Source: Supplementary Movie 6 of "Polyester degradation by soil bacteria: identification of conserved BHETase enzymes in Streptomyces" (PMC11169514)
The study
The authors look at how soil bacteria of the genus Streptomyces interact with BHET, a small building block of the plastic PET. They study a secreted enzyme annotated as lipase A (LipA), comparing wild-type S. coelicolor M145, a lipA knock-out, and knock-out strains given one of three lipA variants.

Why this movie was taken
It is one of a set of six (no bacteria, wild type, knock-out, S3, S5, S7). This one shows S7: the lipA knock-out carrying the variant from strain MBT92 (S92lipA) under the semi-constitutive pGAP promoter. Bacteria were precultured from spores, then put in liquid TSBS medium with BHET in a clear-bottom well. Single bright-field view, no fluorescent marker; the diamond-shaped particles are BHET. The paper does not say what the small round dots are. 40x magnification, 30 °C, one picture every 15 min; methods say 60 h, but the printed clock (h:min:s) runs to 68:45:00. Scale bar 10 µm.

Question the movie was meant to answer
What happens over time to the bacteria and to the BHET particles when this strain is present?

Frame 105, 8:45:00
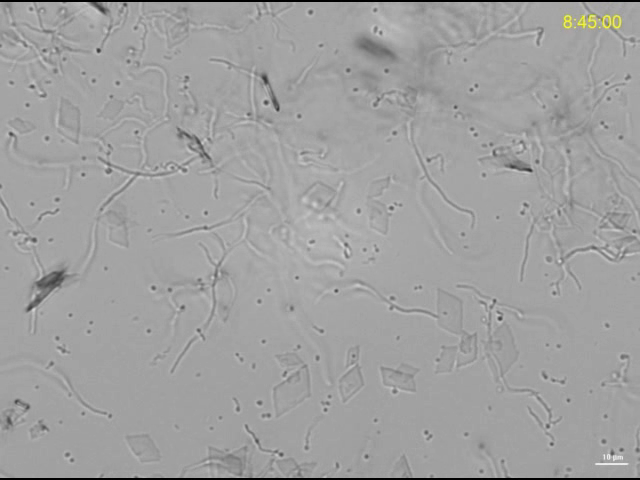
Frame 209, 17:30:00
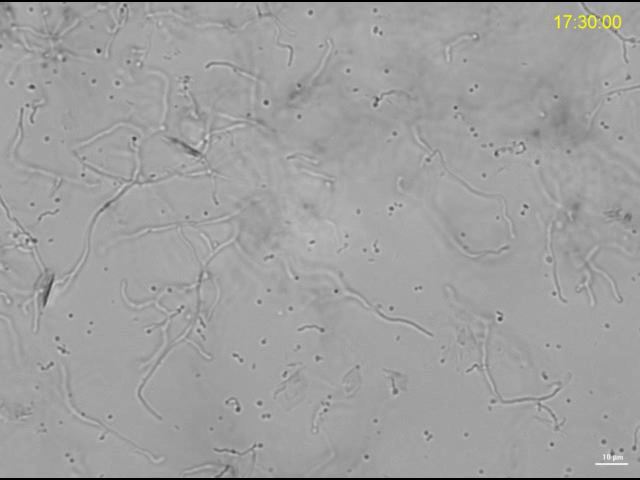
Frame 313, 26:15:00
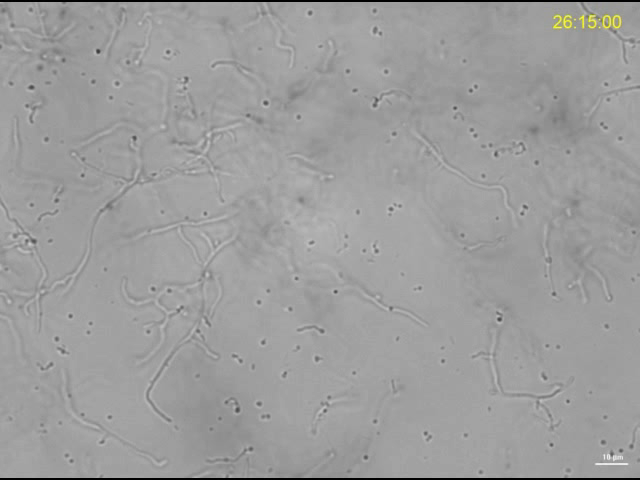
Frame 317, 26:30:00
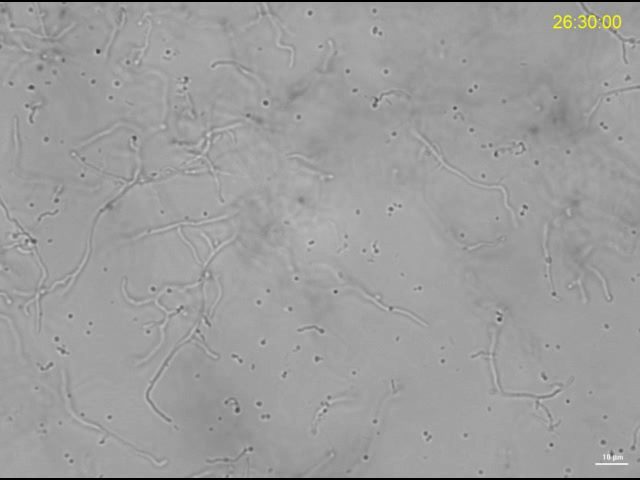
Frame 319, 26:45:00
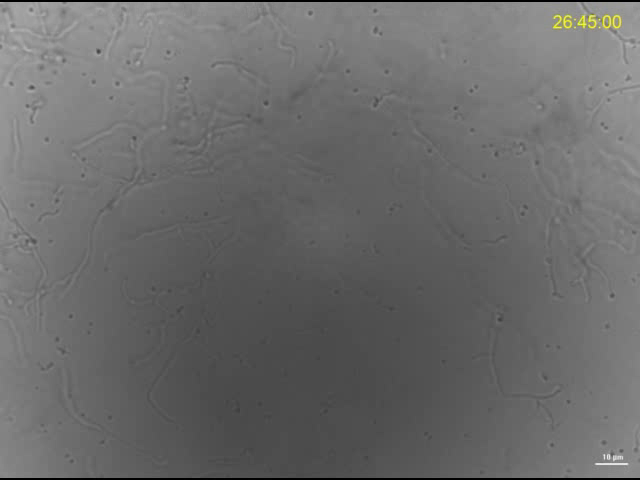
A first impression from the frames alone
Growth stops in a still sparse culture, in old hyphae and new germlings alike, at about the time BHET erosion becomes general. Seen: extension falls sharply near 10 h. Germlings that start only at about 8-12 h (a hooked one and a short bent one near the lower plates) also stop after a few micrometres. Much of the focal plane is still empty. Ageing of single hyphae would not stop both groups together, so something shared in the medium is likely. Known: ester hydrolysis of BHET releases carboxylic acids. Inference: fast S92LipA action could acidify the well or release inhibitory products, so rapid degradation limits the degrader. The earlier comparison points the same way: the knock-out cleared BHET later, yet its field filled with more hyphae. Oxygen or nutrient loss to dense mycelium outside this plane is a strong alternative, and each strain is one field.

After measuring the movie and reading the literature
Filaments stop growing in four of five strains
The bacterial filaments in view largely stop lengthening between about 9 and 12 hours, but this also happens in three of the four other strains filmed, including the one lacking the enzyme, so it is not special to this enzyme variant and may simply be exhaustion of a still well, which nobody measured.

The first reader saw S7 hyphae stop growing in a field that still looked empty and proposed that fast BHET breakdown by S92LipA poisons or acidifies the well. No test of cause was possible here: no pH, oxygen, BHET-free culture or z-stack exists, and each strain is one field.

The stop itself is real. New in-plane length fell from 517 um/h at 8 h to 90 at 12 h and 2 at 20 h; the bacteria-free movie gave 0-3. The one tip tracked point by point slowed from about 14 to 2 um/h between 8 and 11.5 h. Of two germlings, one stopped at about 10 h, but the other nearly doubled between 10 and 13 h. Old and new hyphae slow in the same window, not at one moment. Usable plates began to fade at 7-10 h, so erosion starts before or with the stop, as the reader said.

The specific explanation fails on comparison. The stop occurs in 4 of 5 bacterial movies: S7, S5, S3 and the knock-out, which has no LipA and stops later, after growing later. One knock-out tip went from about 17-20 to 2 um/h within half an hour near 14 h, before its usable plates had lost a fifth of their contrast. The fifth, wild type, dissolved most of its plates yet kept adding about 90-130 um/h to the end of its film. The knock-out did not make more new in-plane hyphae than S7.

I favour supply exhaustion, probably oxygen, at about 55%. The four arresting cultures each had a growth burst first, and each darkened by 0.4-0.6% near the stop, unlike wild type. The wells held 200 ul, spun down; by my estimate diffusion through such a column feeds less than a micrometre of cells. Against it, wild type accumulated as much new in-plane length as S7 without stopping, with shading like that of S5 at its stop, so a threshold in the visible plane is not supported; that film drifts and refocuses. S7 shading is also flat from 10 to 16 h. Acid would be small at the stated 0.25 mM BHET, but lasting crystals make me doubt that dose.

The paper describes crystal loss, not growth arrest, in the text and Figs 4 and 5 that I read. Supply-limited S. coelicolor in microplates is known. What remains is a caution: erosion time in these movies is confounded with how early each culture grew. Low interest.

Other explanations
1. BHET breakdown products or acid stop growth (first reader). About 12%. For: stop and visible erosion overlap in S7, S5 and S3 and both come later in the knock-out; dissolved BHET can be hydrolysed before crystals visibly shrink. Against: 1 of 1 wild-type field keeps making hyphae at 20-24.75 h when most of its 7 measured plates are at 0-30% contrast; the stated dose, 0.25 mM BHET, gives at most 0.25-0.5 mM acid in a phosphate-buffered broth (established knowledge of TSB, about 14 mM phosphate). Caveat: crystals lasting for days without bacteria suggest more BHET than stated, so the acid bound is insecure.
2. Programmed growth pause or metabolic switch. About 15%; overlaps with supply exhaustion. For: known in other cultures. Against: the young germlings also stop, and no regrowth is seen by 26 h.
3. Growth merely out of focus. About 5% as the whole cause. For: blurred shading. Against: sharp tips stop.
4. Light damage. About 3%. Against: wild type, same interval, does not stop.
5. Ampicillin. About 2%. Same stated medium for wild type.
Remaining 8%: other or unknown.

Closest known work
Nearest opened: PMC9815075 (passages): S. coelicolor in microtiter plates; oxygen transfer rate falls when glucose runs out, and depletion time shifts with filling volume. Same: species, plate format, activity limited by supply. Differs: respiration monitored, no imaging, no BHET, days rather than about 10 h.
PMC1249576 (opened): S. antibioticus shows temporary growth arrests on agar. Same: arrest with space left. Differs: surface culture, regrowth follows.
PMC12211005 (passages): Vibrio gazogenes growth unaffected by 0.5 and 5 mM BHET at 24 h; 30 mM implied reduced growth. Differs: organism, no arrest movie.
PMC3897704 (opened): no usable passage.
Abstract openings only: PMC6629963 (pellets oxygen- and nutrient-limited), PMC3901196 (nutrient depletion switch), PMC8982334 (BHET hydrolysis followed with pH dyes), PMC6727546 (live mycelium imaging).
Left as new: only the timing of the stop in these particular wells, and that it occurs without lipA.

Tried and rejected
Fixed-path kymographs: several S3 and S5 tips visibly slow to a halt at about 9-11 h; poor for S7 because hyphae jump sideways, so positions were read from gridded crops. Total skeleton length: rejected as sole measure because plates and focus contribute. The claim that the knock-out filled with more hyphae: cumulative new in-plane length about 2,280 um against about 3,900 for S7 (plot), not supported. A biomass threshold in the visible plane as the trigger: wild-type values speak against it. S3 plate timing rests on one clean plate. Knock-out plate (458,296) dropped at once at 14.75 h and was not used. Wild-type film drifts and refocuses, so its continued growth was also checked by eye. First hessian script failed, rerun as a check. Largest brightness steps: S7 -65 at frame 317, S3 -16 at frame 727 and -8 at 359, others at most 1.3; unexplained, after the stop.

